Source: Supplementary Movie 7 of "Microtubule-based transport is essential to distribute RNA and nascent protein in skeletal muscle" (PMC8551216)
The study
The authors map where single RNAs lie in mouse muscle fibres and how they move in live muscle cells, and test what microtubules do in this.

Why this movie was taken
It is the drug-treated counterpart of live RNA tracking in untreated cells. Cells are C2C12 mouse myotubes, differentiated on micromolded gelatin, filmed 10 min after adding 5 µg/mL nocodazole, which depolymerizes microtubules. They carry an inducible reporter RNA (Kdm5b coding sequence with 45 MS2 hairpins) and the MS2 coat protein fused to HaloTag, stained with JF646, so labelled RNA particles appear as small spots. Contrast is inverted: signal is dark on a light background. Widefield, 100x objective. The supplement describes several myotubes; the first and last frames show different fields, so clips probably follow one another and the clock may restart. Printed clock (apparently min:s) reads 00:01 in the first frame and 00:53 in the last; frame interval is not stated for this movie. Scale bars 2 µm; magnification differs between fields.

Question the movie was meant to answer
How do labelled RNA particles move in myotubes after nocodazole treatment?

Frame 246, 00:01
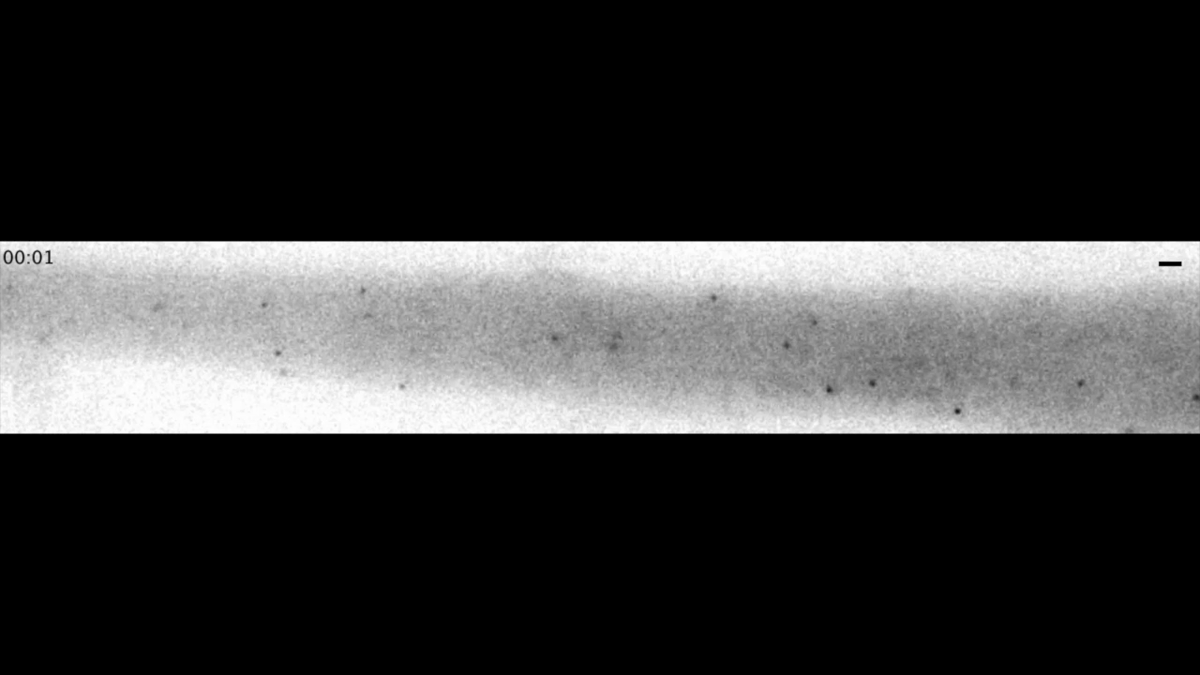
This myotube is a long multinucleate cell formed by fused myoblasts, too large for big RNA-protein particles to cross quickly by diffusion alone. In myotubes, microtubules grow from nuclear envelopes and run largely along the cell's length, and in other cells kinesin and dynein carry mRNPs along such tracks. Here each reporter RNA's MS2 hairpins bind many coat protein-HaloTag molecules, making a spot, while unbound coat protein probably supplies much of the diffuse cytoplasmic haze. Nocodazole sequesters tubulin dimers, so dynamic microtubules shrink without regrowing; some stable, modified ones may survive ten minutes (in muscle fibres a higher dose for four hours removed about 90% of polymer but only about half of the detyrosinated pool; PMC10171867). The test is whether long, directed runs disappear, leaving only diffusion or confinement in the crowded cytoplasm.

At this moment the myotube still holds its elongated form, and about fifteen to twenty RNA particles lie scattered along it, both in the interior and near the lateral edges, with no single large cluster. Particles differ in contrast: some are compact and strong, others faint and smeared, as in the close-up, which could reflect focal depth, motion during exposure or RNA copy number. Microtubules are not labelled, so drug action is inferred from the treatment; no nucleus is visible in this stretch, and one frame cannot yet show how any particle moves.

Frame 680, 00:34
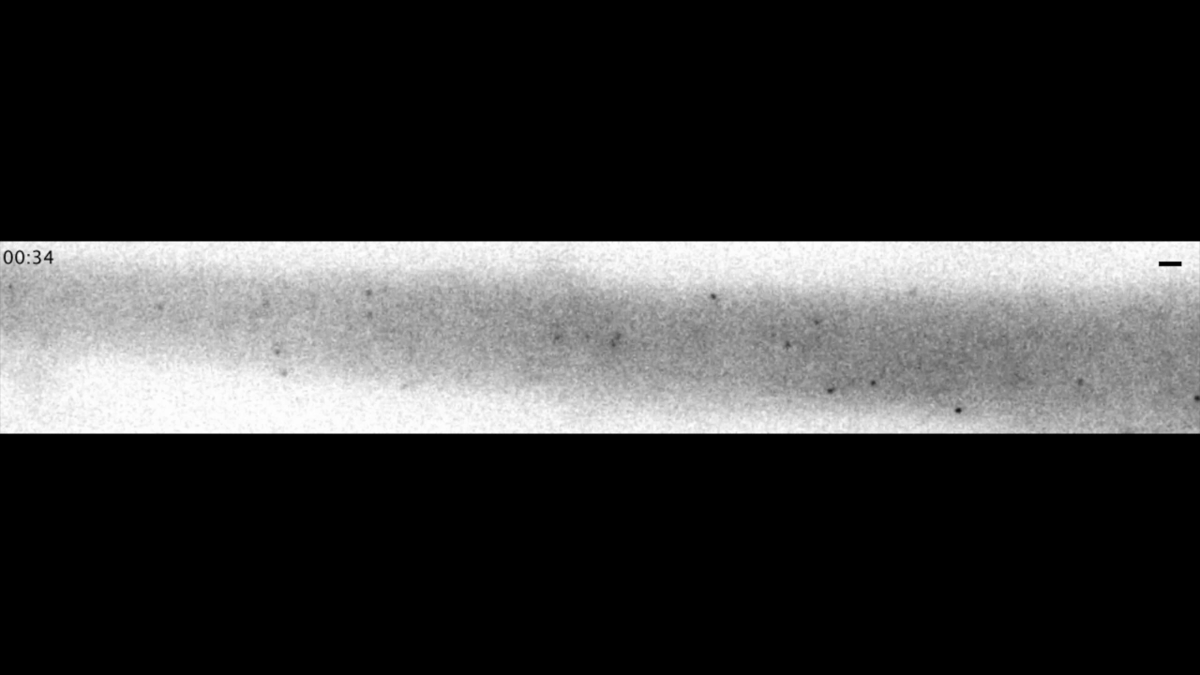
Over about half a minute the RNA particles stay almost where they were, as expected if nocodazole has removed the tracks for long-range transport. Nearly all the clear particles can be matched from start to finish, both near the lateral edges and in the interior, and most have shifted by no more than about half a micrometre. None makes a sustained run along the myotube's axis; a motor moving at roughly 1 µm/s, typical in other cells, would have covered tens of micrometres.

The particles also move less than free diffusion predicts: even at a slow 0.1 µm²/s, they should have wandered several micrometres. They are therefore probably confined or tethered, perhaps by crowded cytoplasm, developing myofibrils, actin or ER membranes, although none of these is labelled. The two close interior particles change their apparent arrangement only locally, consistent with jiggling in place. Several particles weaken, which could be bleaching or defocus rather than RNA loss. Without untreated cells here, this stillness cannot be attributed to the drug alone.

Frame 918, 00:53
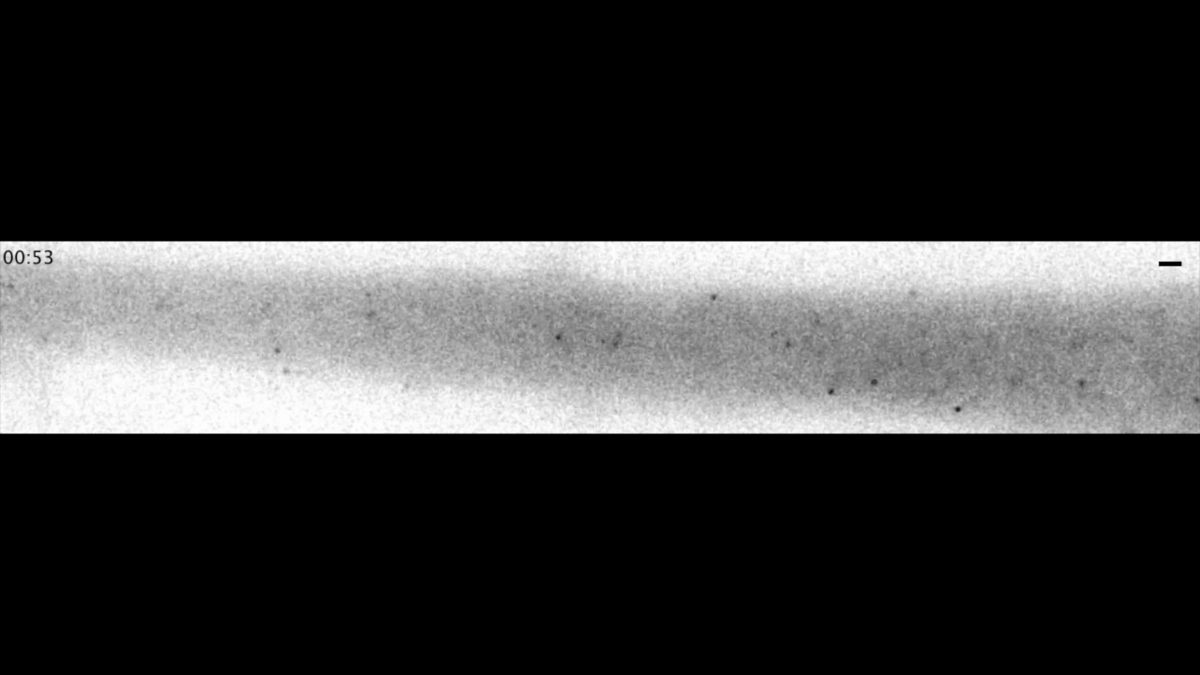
The RNA particles remain held in place for another 19 seconds, which strengthens the case for confinement over free diffusion. Followed through the whole clip, the clear particles end within about 0.1 to 0.25 µm of where they began, and none makes a directed run. Their displacement does build up, but very slowly and less than in proportion to time: the typical shift is about 0.13 µm over half a minute, once measurement error is allowed for. That corresponds to an effective mobility near 0.0001 µm²/s, a thousandfold below the slow free diffusion I used for comparison, and its shape suggests creeping within, or together with, a soft matrix rather than rigid anchoring. The particle at the lateral edge barely shifts and keeps its contrast, so it is probably restrained in depth as well, perhaps by cortical actin or membrane.

Some interior particles fade and then strengthen again at the same spot, and the coat-protein haze does not dim, so bleaching is unlikely to explain it; small movements through the focal plane or image noise would. Fast-diffusing RNAs would blur into the haze, so a mobile fraction cannot be excluded, nor can tethering that was already present before nocodazole.

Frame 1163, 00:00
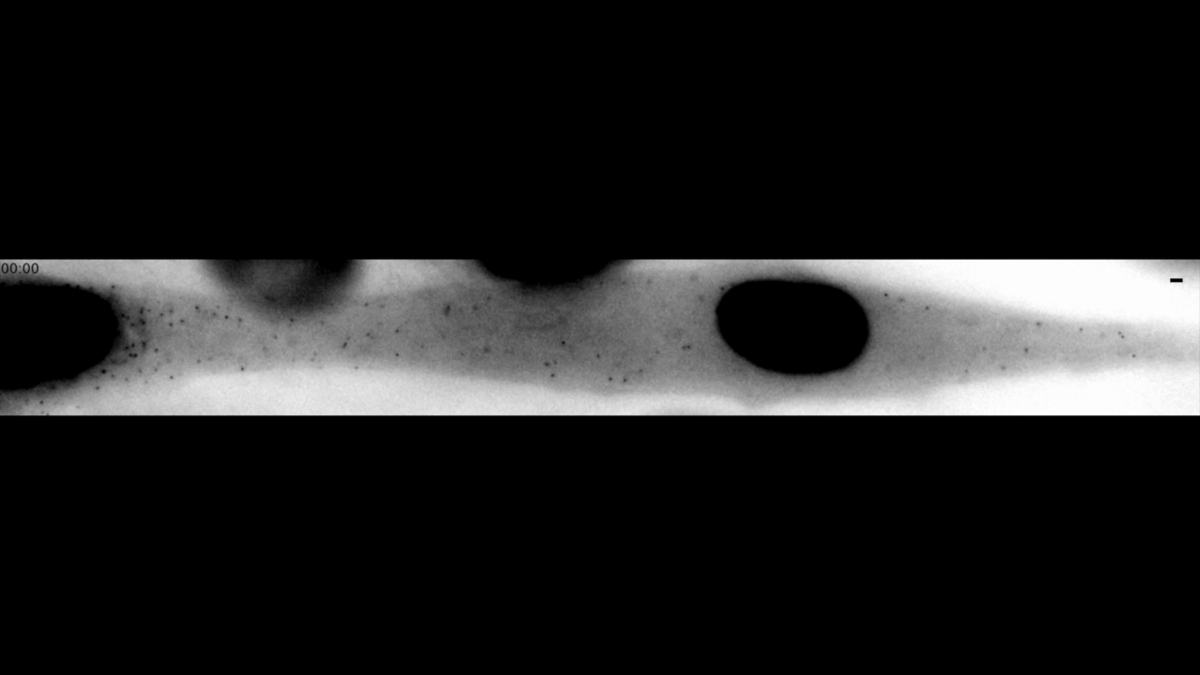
This is a second treated myotube with the clock restarted, so nothing here continues the earlier tracks. It shows where RNA may come from: the particles crowd within about 5 µm of one nucleus and thin out along the cytoplasm, while another large nucleus has few beside it. Probably the first nucleus, or one near it, transcribes more reporter and its RNAs disperse slowly. Selective retention there is an alternative.

Yet a few particles lie some 40 µm beyond the second nucleus, in the tapering part of the cell. They were most likely delivered before microtubules were lost, since ten minutes of drug leaves the older distribution largely in place, though local transcription could also supply them.

The intense nuclei probably reflect nuclear import of unbound coat protein, commonly given a localization signal. Nuclei are therefore visible through the label, but their signal hides any transcription sites. Particle motion cannot yet be judged here.

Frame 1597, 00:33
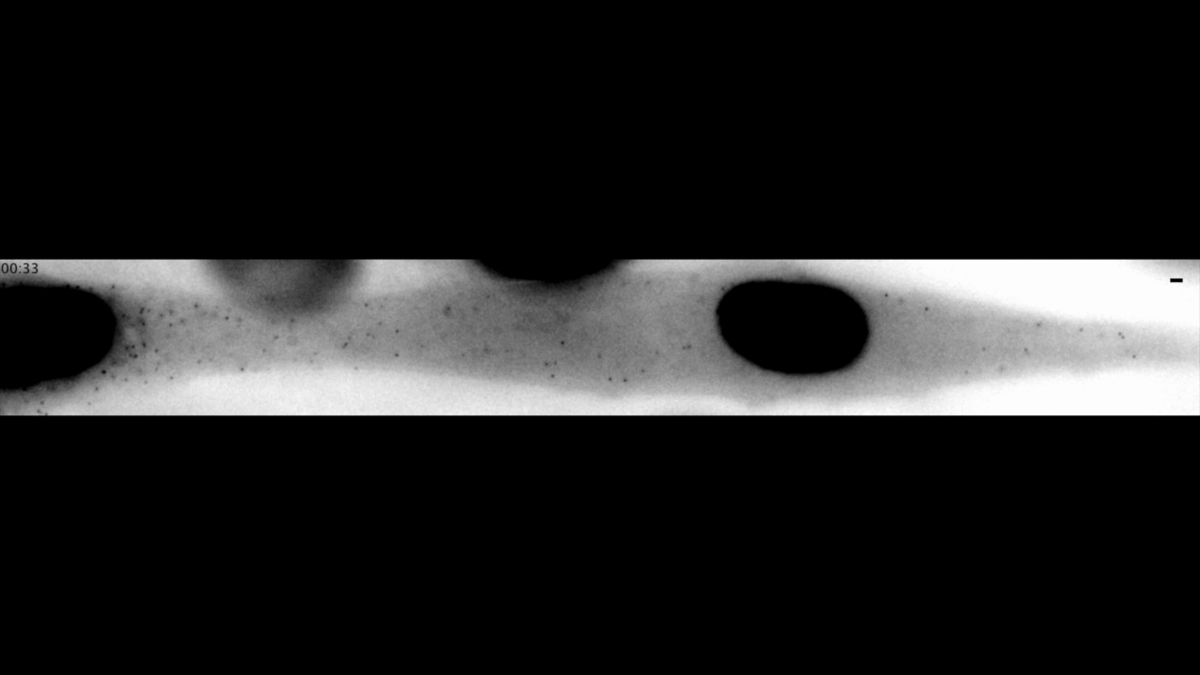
Most RNA particles of this second myotube also stay confined, so the crowding beside one nucleus does not spread over 33 seconds. Where they are sparse enough to match, both along the mid-cytoplasm and in the far taper, nearly all shift by only about 0.1 to 0.3 µm, with no net displacement along the axis. Close neighbours trade contrast but remain at the same sites, again suggesting jiggling within small pockets. Inside the dense perinuclear crowd, individual identities are less certain.

One particle is an exception. In thinly labelled cytoplasm below the first nucleus, it wanders about 2 µm in the first 16 seconds, then comes part of the way back, while strong neighbours a few micrometres away stay put. The reversal and irregular path look more like diffusion in a looser space than motor transport. It may lie in this cell's thin margin or in an adjoining cell. So the cytoplasm does not hold every RNA equally.

For the confined majority, mobility near 0.0001 µm²/s would carry a particle only about half a micrometre in ten minutes. Diffusion after the drug therefore probably could not have populated the taper, which favours earlier delivery or local synthesis. Slow escape alone could also maintain the perinuclear crowd, without selective retention. Whether microtubules would have mobilised these RNAs still requires the untreated comparison.

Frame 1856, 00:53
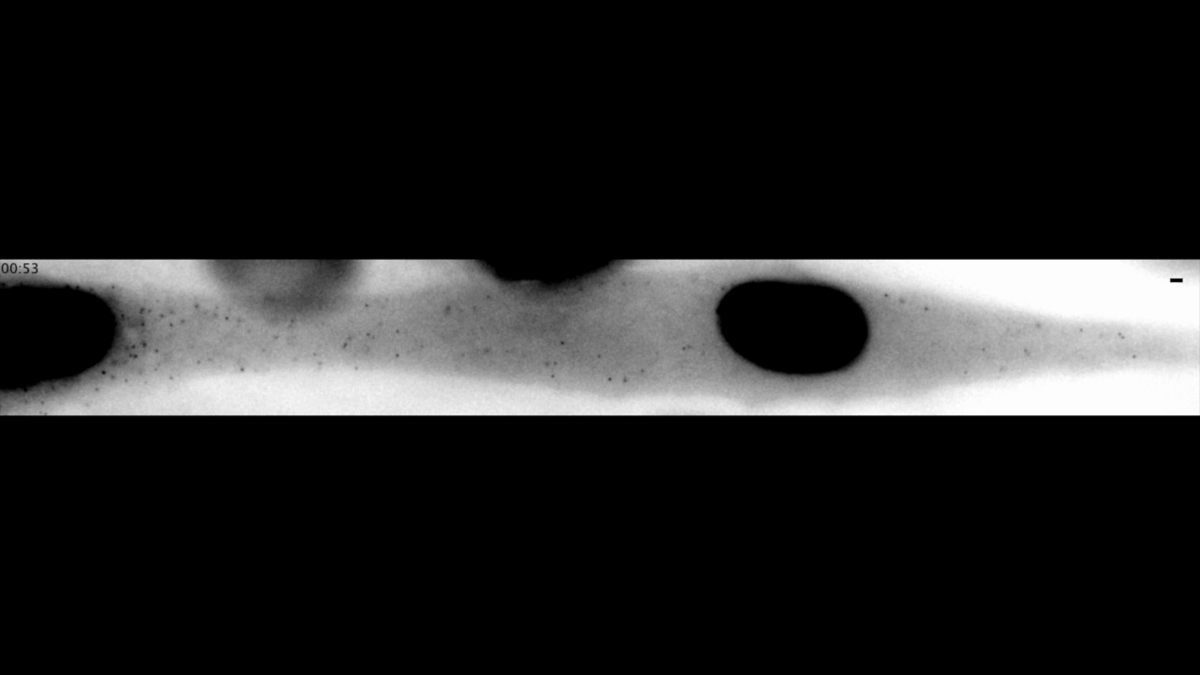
One RNA particle of this second myotube now makes a short, directed-looking run, the clearest exception to confinement. Lying beside a neighbour in the cytoplasm below the blurred nucleus, it holds its site until about 00:45. It then shifts about 1.4 µm along the myotube's axis in roughly six seconds, away from the crowded nucleus, reaching about 0.5 µm/s, and stops again. Its neighbour does not move, so the cell is not carrying it. A motor on a surviving, stable microtubule could do this; actin-based movement or a hop between pockets could too, and one event cannot separate them.

Nearly all other traceable particles, in the far taper, mid-cytoplasm and perinuclear crowd, stay at their sites, typically within 0.1 to 0.3 µm of where they began. Close neighbours keep nearly the same spacing, although independent free diffusers would have scattered. Displacements grow, but much more slowly than in free diffusion, so these particles are probably tethered to, or caged within, a slowly creeping cytoplasmic matrix.

The perinuclear crowd also persists, without visibly spreading. Rates extrapolated from the confined particles will underestimate RNA spread if such runs recur. The clip therefore shows mostly local confinement after nocodazole, with rare movement still possible, but cannot show that microtubule loss caused the confinement.

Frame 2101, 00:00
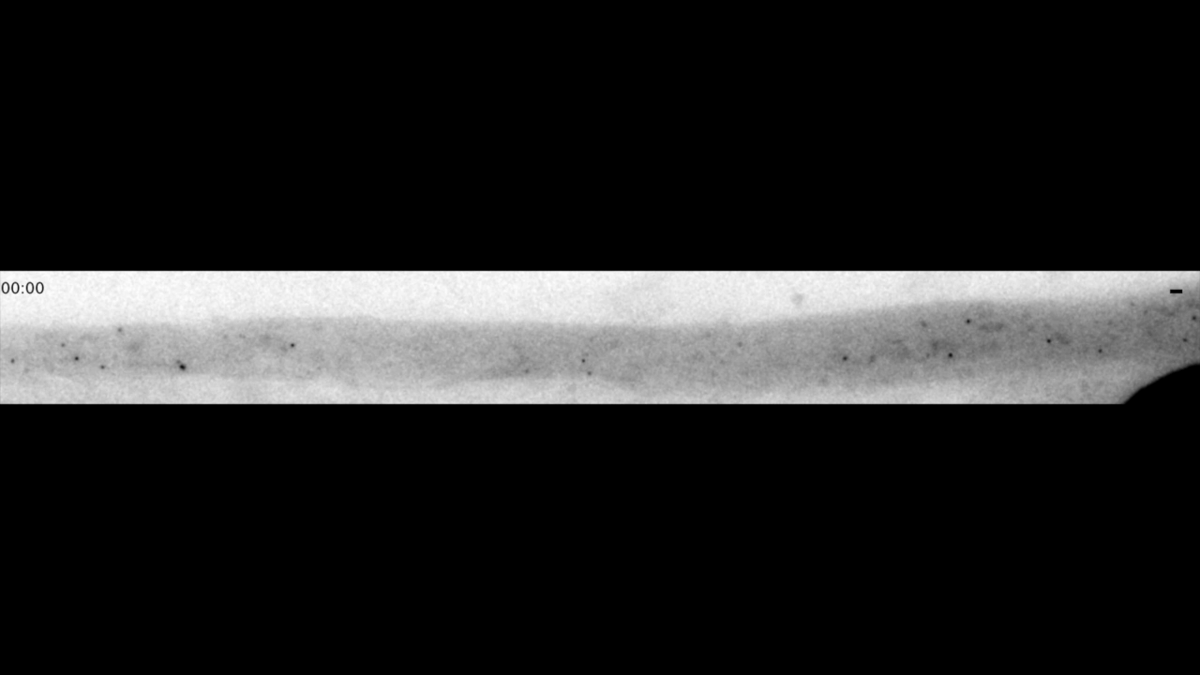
This third treated myotube is a separate cell with a restarted clock, so it offers another test of confinement but does not yet show motion. Its RNA particles are sparse, about fifteen to twenty clear ones over nearly 200 µm. They lie in loose groups toward both ends of the view with fewer between, and some are more than 150 µm from the only nucleus-like body in view, at the lower edge.

With the low mobility estimated earlier, diffusion could not have carried RNAs that far since the drug was added. They probably arrived earlier or came from nuclei beyond the field; that body may even belong to a neighbouring cell. Unlike the second myotube, this one has no dense crowd beside the visible nuclear edge, so perinuclear accumulation is not uniform and may reflect local reporter output. Two touching particles could be a shared assembly or chance neighbours; whether they stay together will help tell.

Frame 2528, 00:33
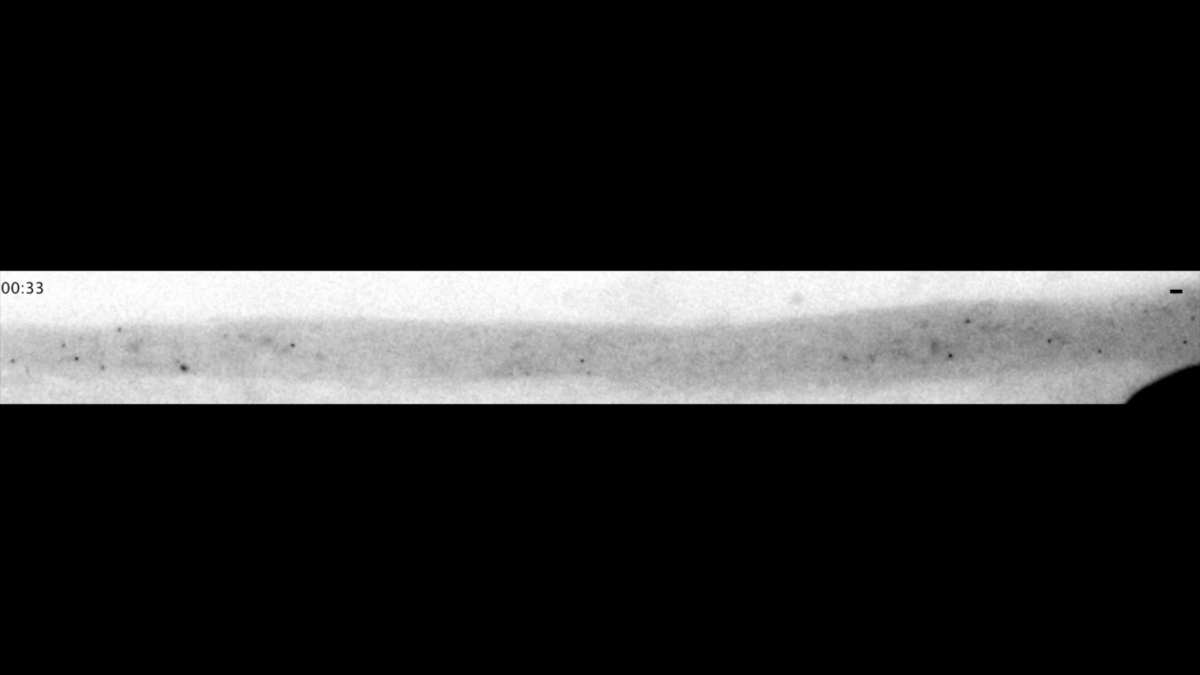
Most RNA particles of this third myotube are held at their sites too, in both the sparse cytoplasm and the looser groups. Over 33 seconds the clear ones stay within roughly 0.1 to 0.4 µm, none runs along the axis, and the thinly populated middle stretch gains no clear particles. Confinement far from any visible nucleus suggests that it is a common property of the cytoplasm rather than retention beside nuclei.

One dim particle in the denser group nearer the nucleus-like body does move. It holds its site for about 11 seconds, then creeps roughly 1.2 µm across the cell, towards its lower margin, over the next 20, while brighter particles around it stay put. That pace, under 0.1 µm/s, is slow for a microtubule motor. Slow drag by another moving structure or a loose cage would fit as well.

The touching pair stays together while its outline changes between compact and elongated, so its members probably jiggle against each other. This does not prove a shared assembly, because neighbours trapped in adjoining pockets would also stay close. The coat-protein haze lightens gradually along the cell, so bleaching probably contributes where particles weaken; it does not show RNA loss. Untreated cells are still needed to assign the stillness to nocodazole.

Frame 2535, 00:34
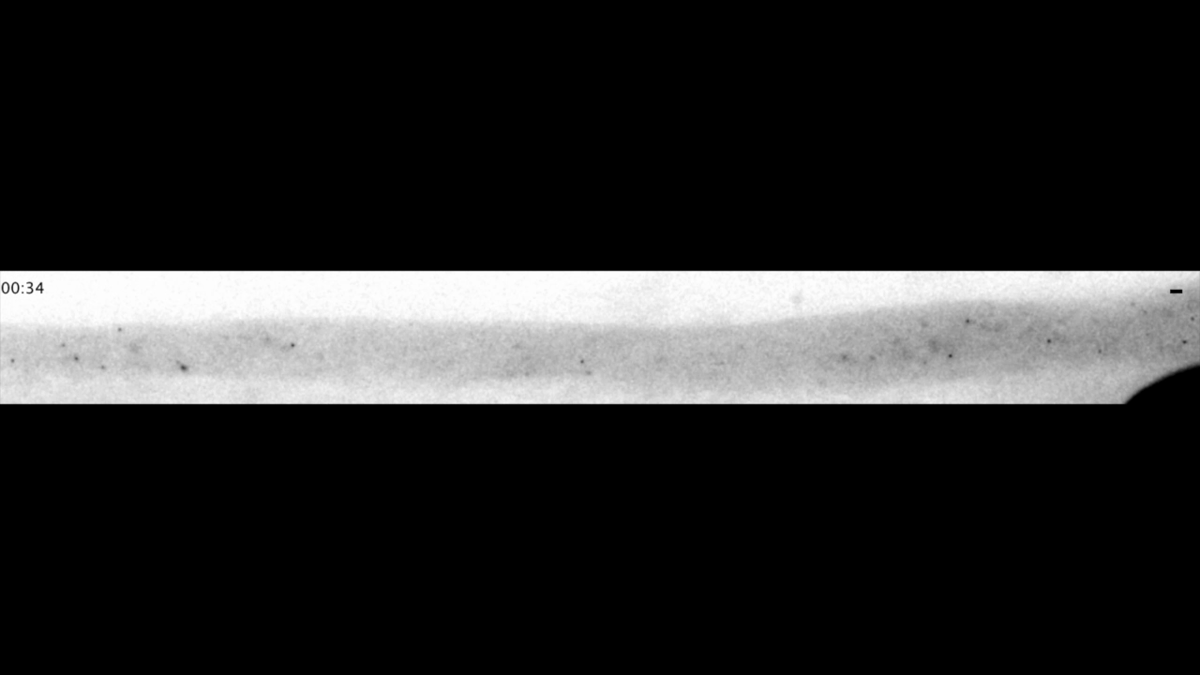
The RNA particles barely move over this interval, which is only about half a second. The clear ones shift by about 0.1 µm or less, near the limit of what can be measured here, and the touching pair stays together. That adds little to the confinement seen over 33 seconds, but it also shows none of the roughly half-micrometre steps expected of a particle riding a motor at 1 µm/s.

One faint spot near the nucleus-like body disappears while another appears about 4 µm away. A single particle would have had to travel at about 8 µm/s, so these are more likely two dim particles drifting through the focal plane, or noise. The pair of frames cannot rule out a rare, fast-moving RNA.

The coat-protein haze drops by about an eighth in this single step, and the background outside the cell falls with it. The change is therefore in illumination or display, not bleaching or a loss of coat protein, and the weakening of a particle at this moment says nothing about its RNA.

